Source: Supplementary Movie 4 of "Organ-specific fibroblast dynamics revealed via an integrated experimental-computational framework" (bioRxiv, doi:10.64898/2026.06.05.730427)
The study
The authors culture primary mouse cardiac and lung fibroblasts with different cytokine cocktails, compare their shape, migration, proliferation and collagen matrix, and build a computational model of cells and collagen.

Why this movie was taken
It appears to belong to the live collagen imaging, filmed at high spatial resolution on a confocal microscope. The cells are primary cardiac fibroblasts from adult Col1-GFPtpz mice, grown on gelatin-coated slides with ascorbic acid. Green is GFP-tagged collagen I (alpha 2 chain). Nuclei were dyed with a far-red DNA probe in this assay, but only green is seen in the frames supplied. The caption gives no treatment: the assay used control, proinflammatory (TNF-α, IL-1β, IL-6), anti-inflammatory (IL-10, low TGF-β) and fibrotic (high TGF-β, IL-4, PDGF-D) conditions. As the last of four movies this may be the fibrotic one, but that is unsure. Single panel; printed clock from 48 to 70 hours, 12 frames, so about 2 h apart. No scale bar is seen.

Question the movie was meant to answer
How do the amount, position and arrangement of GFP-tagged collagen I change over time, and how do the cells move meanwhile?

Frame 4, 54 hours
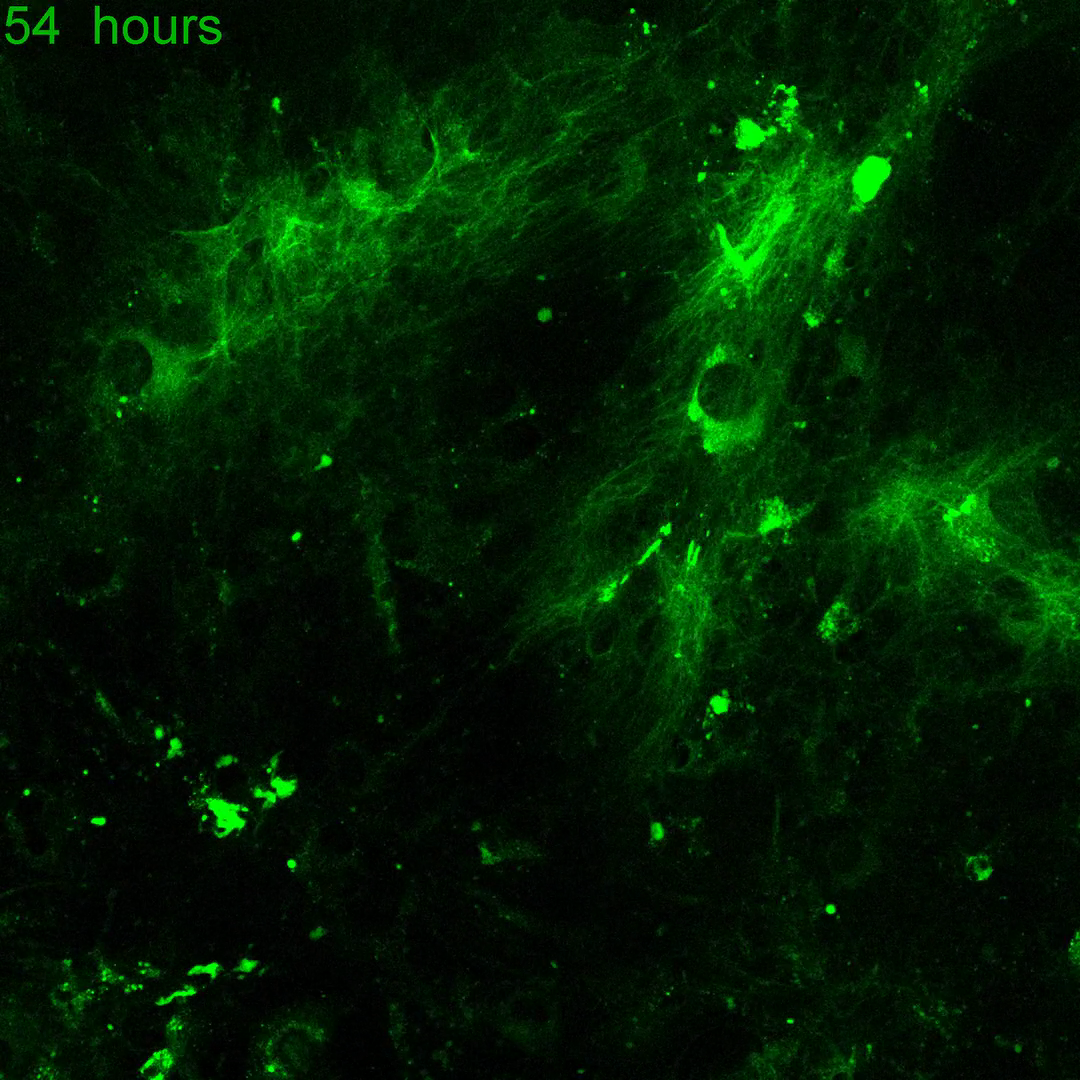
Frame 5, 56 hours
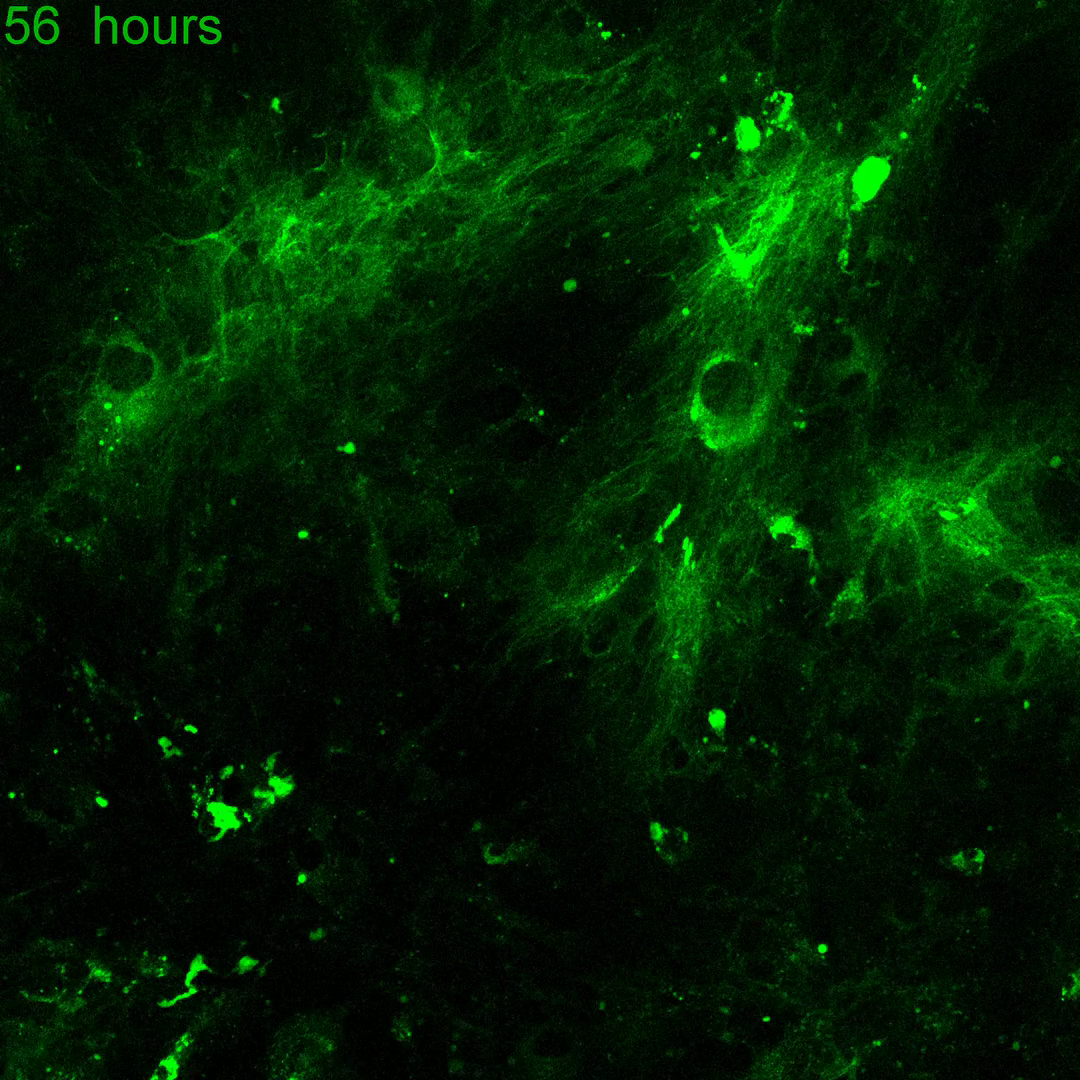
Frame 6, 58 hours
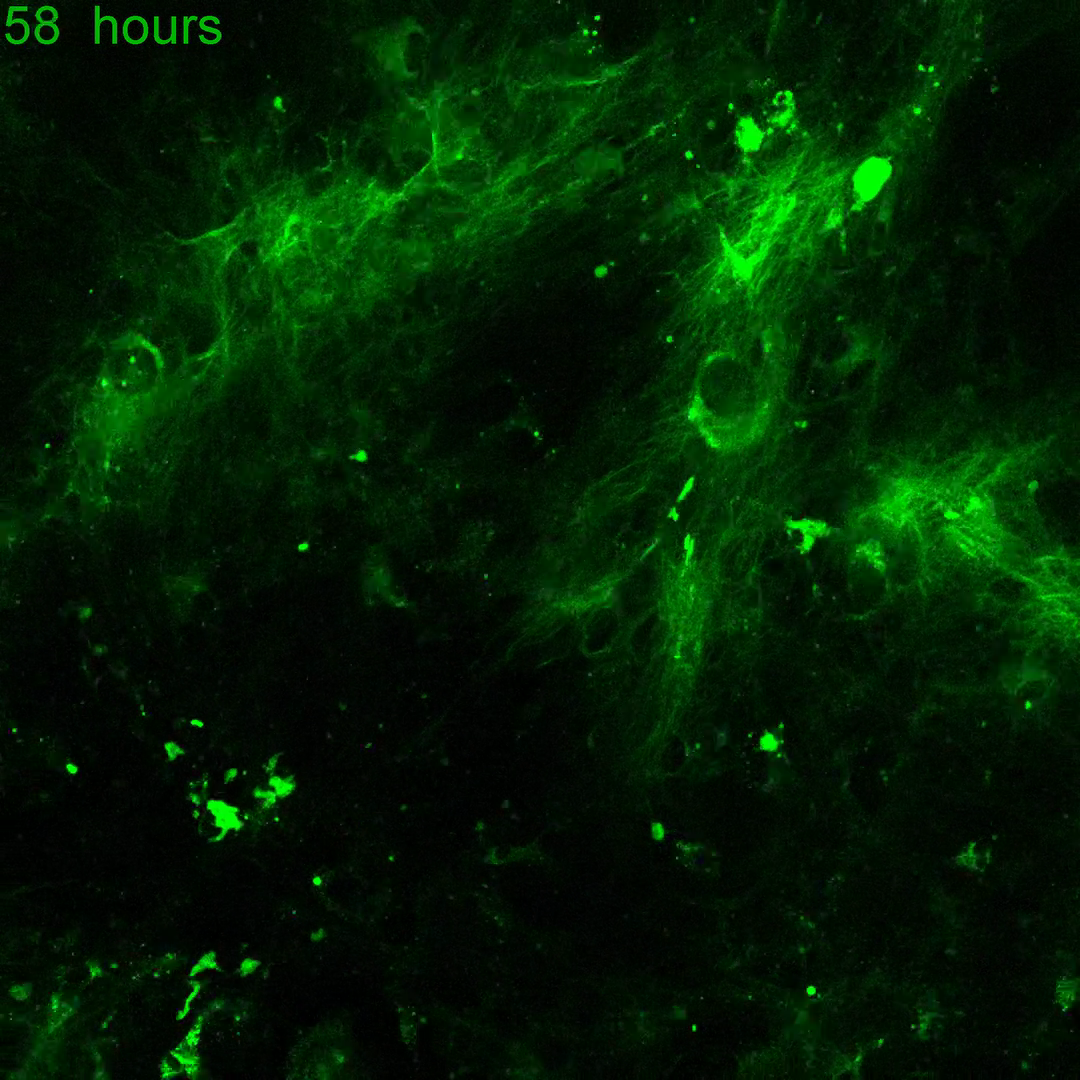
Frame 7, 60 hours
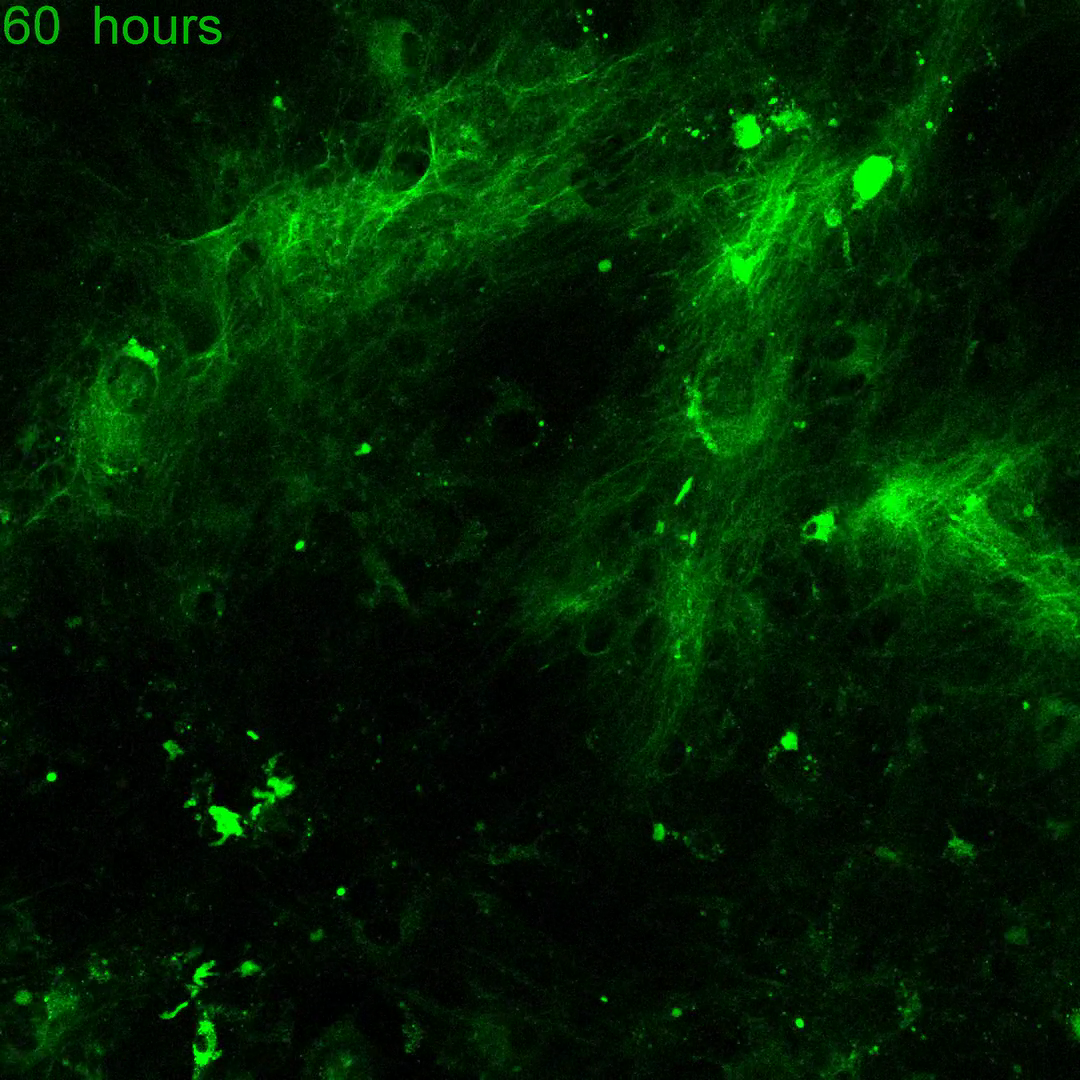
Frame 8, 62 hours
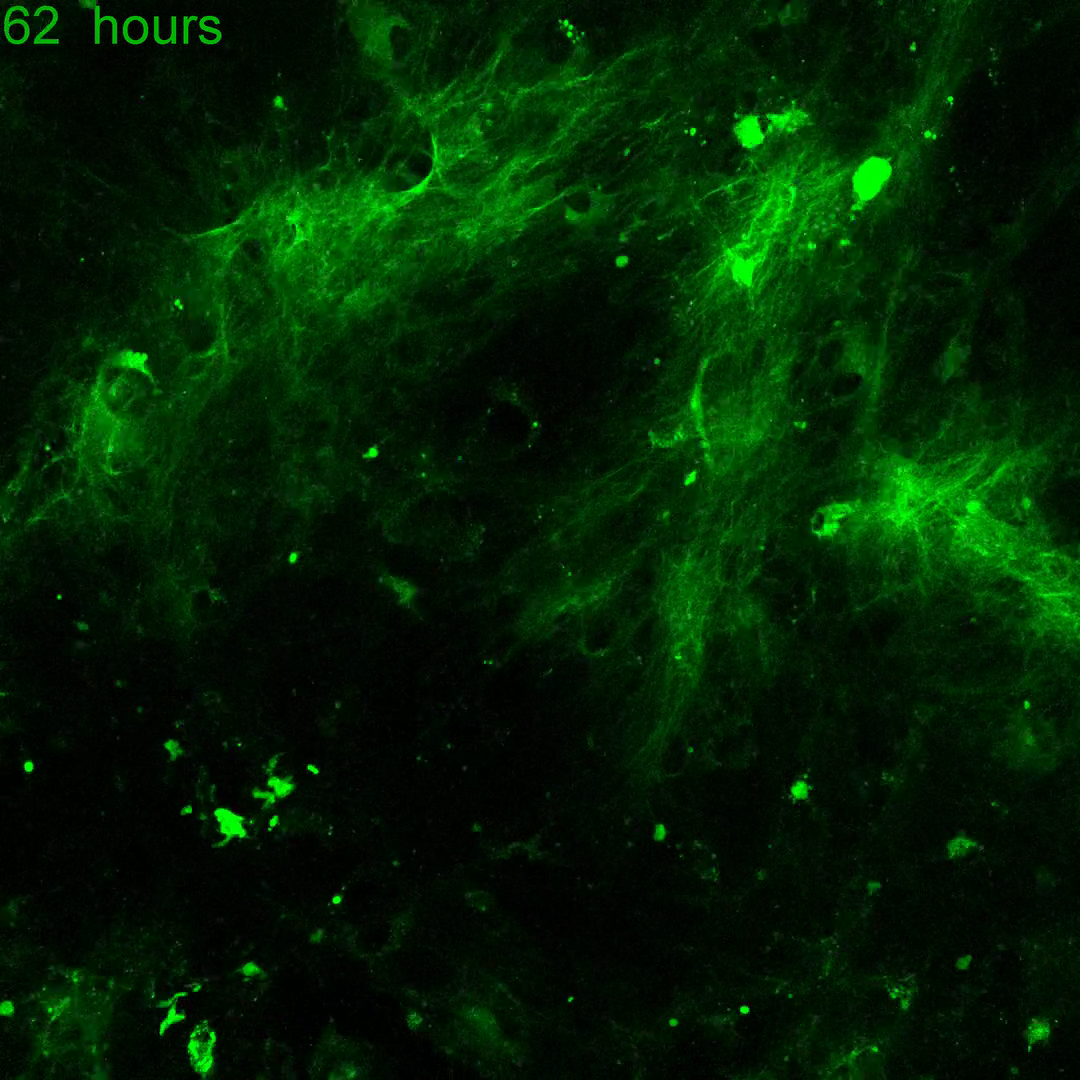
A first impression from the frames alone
A collagen rod moves stepwise back to the producer while its parallel neighbour fragments. The frames show the nearer rod closer to the producer at 56, 58 and 62 h and about in contact with its curved edge at 64 h. The parallel rods break up and nearly vanish by 62 h, while surrounding fibrils hold their place. Whole-field drift does not fit. It is established that fibroblasts pull collagen through adhesions and can internalise it. Inference: one rod is reeled in by a dim process while its neighbour is cut, taken up or released. A cell may be recovering matrix it had placed outside. With two-hour gaps, replacement of one rod by another cannot be excluded.

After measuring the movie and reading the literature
Bright collagen rods travel, shrink and vanish
In one event in one of four movies, a very bright collagen-labelled rod moved in steps towards a collagen-making heart fibroblast, shrinking on the way, while a rod beside it broke up and disappeared; whether the rods lay outside the cell or inside a thin cell process was not tested.

The test that matters most could not be run: nothing here marks the cell membrane, so we cannot say whether these rods are collagen outside a cell or inside a thin process. The one substitute, searching enhanced images for a process joining rod and producer, found none. That counts against the reading I still rank first.

What is seen is one event, at one producer, in one of four movies. With the field steady to about a pixel and four of eight fibril patches within 3 px throughout (the other four, lower in the field, are less steady), a bright rod closes on the producer. The gap is about 80, 61, 33, 32 and 14 px at 54-62 h, and a spot joins the edge at 64 h. A parallel rod is whole at 56-58 h, in pieces at 60 h and gone by 62 h.

Three details complicate a simple retrieval. The moving rod shrinks from 33 to 18 px and from 28.9k to 17.7k flux between 60 and 62 h; its trailing knob moves about 18 px the other way at 58-60 h; and the docked spot stays at the edge to 68 h without seen entry. There is also an earlier half: as the producer's very bright area falls from 4158 to 1818 px at 48-50 h, rods appear beyond its lower edge and bright material increases in the rod window to 54 h.

Extension and later shortening or emptying of a collagen-filled process would fit this (about 35%, inferred). A single frame of Movie 1 shows a bright swelling in a visible process. Pulling of an outside rod by the producer remains possible (about 20%), but the producer's dark nucleus fades from 60 h, so even the receiving cell is uncertain. Movie 2 warns that a rod can travel up to 287 px in 2 h without a producer; carriage by an unseen cell or by flow gets about 25%, and replacement or loss from the plane about 15%.

The full pattern occurs in 0 of the 3 other movies. The preprint's account of this assay and Figure 5 do not mention it. The nearest opened paper, PMC12012225, shows moving collagen packages and fibrils pulled into loops; uptake and reuse of collagen are also known. Left as new is one shrinking rod that returns, cause unknown. Two close papers could not be read. Imaging every few minutes in 3D with a membrane dye, and anti-GFP on unpermeabilised cells, would decide inside from outside.

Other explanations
1. Extracellular rod pulled back by the producer, neighbour cut or taken up (first reader). About 20%. For: stepwise approach in 1 of 3 bodies; 4 of 4 upper fibril patches still. Against: flux falls about 39% between 60 and 62 h; knob goes the other way; no link seen; spot remains at the edge near (693,465) to 68 h and is not seen to enter. Force, cutting and uptake are all untested.
2. Particle carried by an unrelated dim cell or by flow. About 25%. For: the Movie 2 rod, 51-58 px long from 56 to 68 h, makes steps of about 82, 287 and 219 px and then slows beside matrix; a dim crescent object lies between rod and producer in Movie 4 at 62 h and further left at 64 h. Against: the Movie 4 rod advances towards the producer and shrinks, unlike that in Movie 2.
3. Separate rods forming and dissolving in place, or leaving the plane. About 15%. For: 2 h gaps; ambiguous link at 54-56 h; knob reversal. Against: similar size and angle at 58-60 h; 8 of 8 fibril patches still correlate across 60-62 h (r 0.85-0.98), arguing against general focus loss but not against one rod leaving the plane.
4. Drift, splice or display artefact. Under 2%.
The remainder is unassigned.

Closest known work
Nearest opened: PMC12012225 (passages), live mNeonGreen collagen alpha 2(I). Same: tagged collagen I, collagen packages moving along microtubules to the cell edge, fibril growth with pauses, fibrils pulled into loops. Differs: no shrinking fibril trajectories, and no rod seen returning over hours in the passages read. What is left as new is only the single out-and-back, shrinking rod seen here; its mechanism is unknown.
PMC6759523 (opened in passages): GFPtopaz-collagen in bone cells from the laboratory that donated this line; dynamic assembly tied to cell motility; no returning rod in the passages read.
PMC11735028 (passages) and PMC12595305 (passages): fibroblasts take up collagen I and reuse it for fibrils. Same: recovery as an idea. Differs: labelled or conditioned-medium collagen taken up into cells, not a large rod approaching a producer.
Not available: PMC3856828 (Kalson 2013, myosin II and fibril uptake) and PMC11984634 (Silverman 2024), known here only through PMC12012225. PMC2764386: listing only.

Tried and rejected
Whole-field drift: rejected. Local matrix movement carrying the rod: unlikely, the 4 upper fibril patches stay within 3 px; the 4 others are less steady. General focus loss at 62 h: unlikely. A joining process in enhanced images: looked for, not found. A dark oval near (645,520) as the nucleus of a carrying cell: not supported, it remains after the rods have gone. Automatic linking of compact objects: 45, 46, 36 and 15% of links exceed 10 px in Movies 4, 1, 3 and 2; many links may be wrong, but bright objects commonly move, which weakens any claim from one rod. A strict rod detector missed the Movie 2 rod; looser settings found it. Rod-window area as proof of total disappearance: withdrawn, since the rod leaves the window. Physical speed not calculated: no scale given.

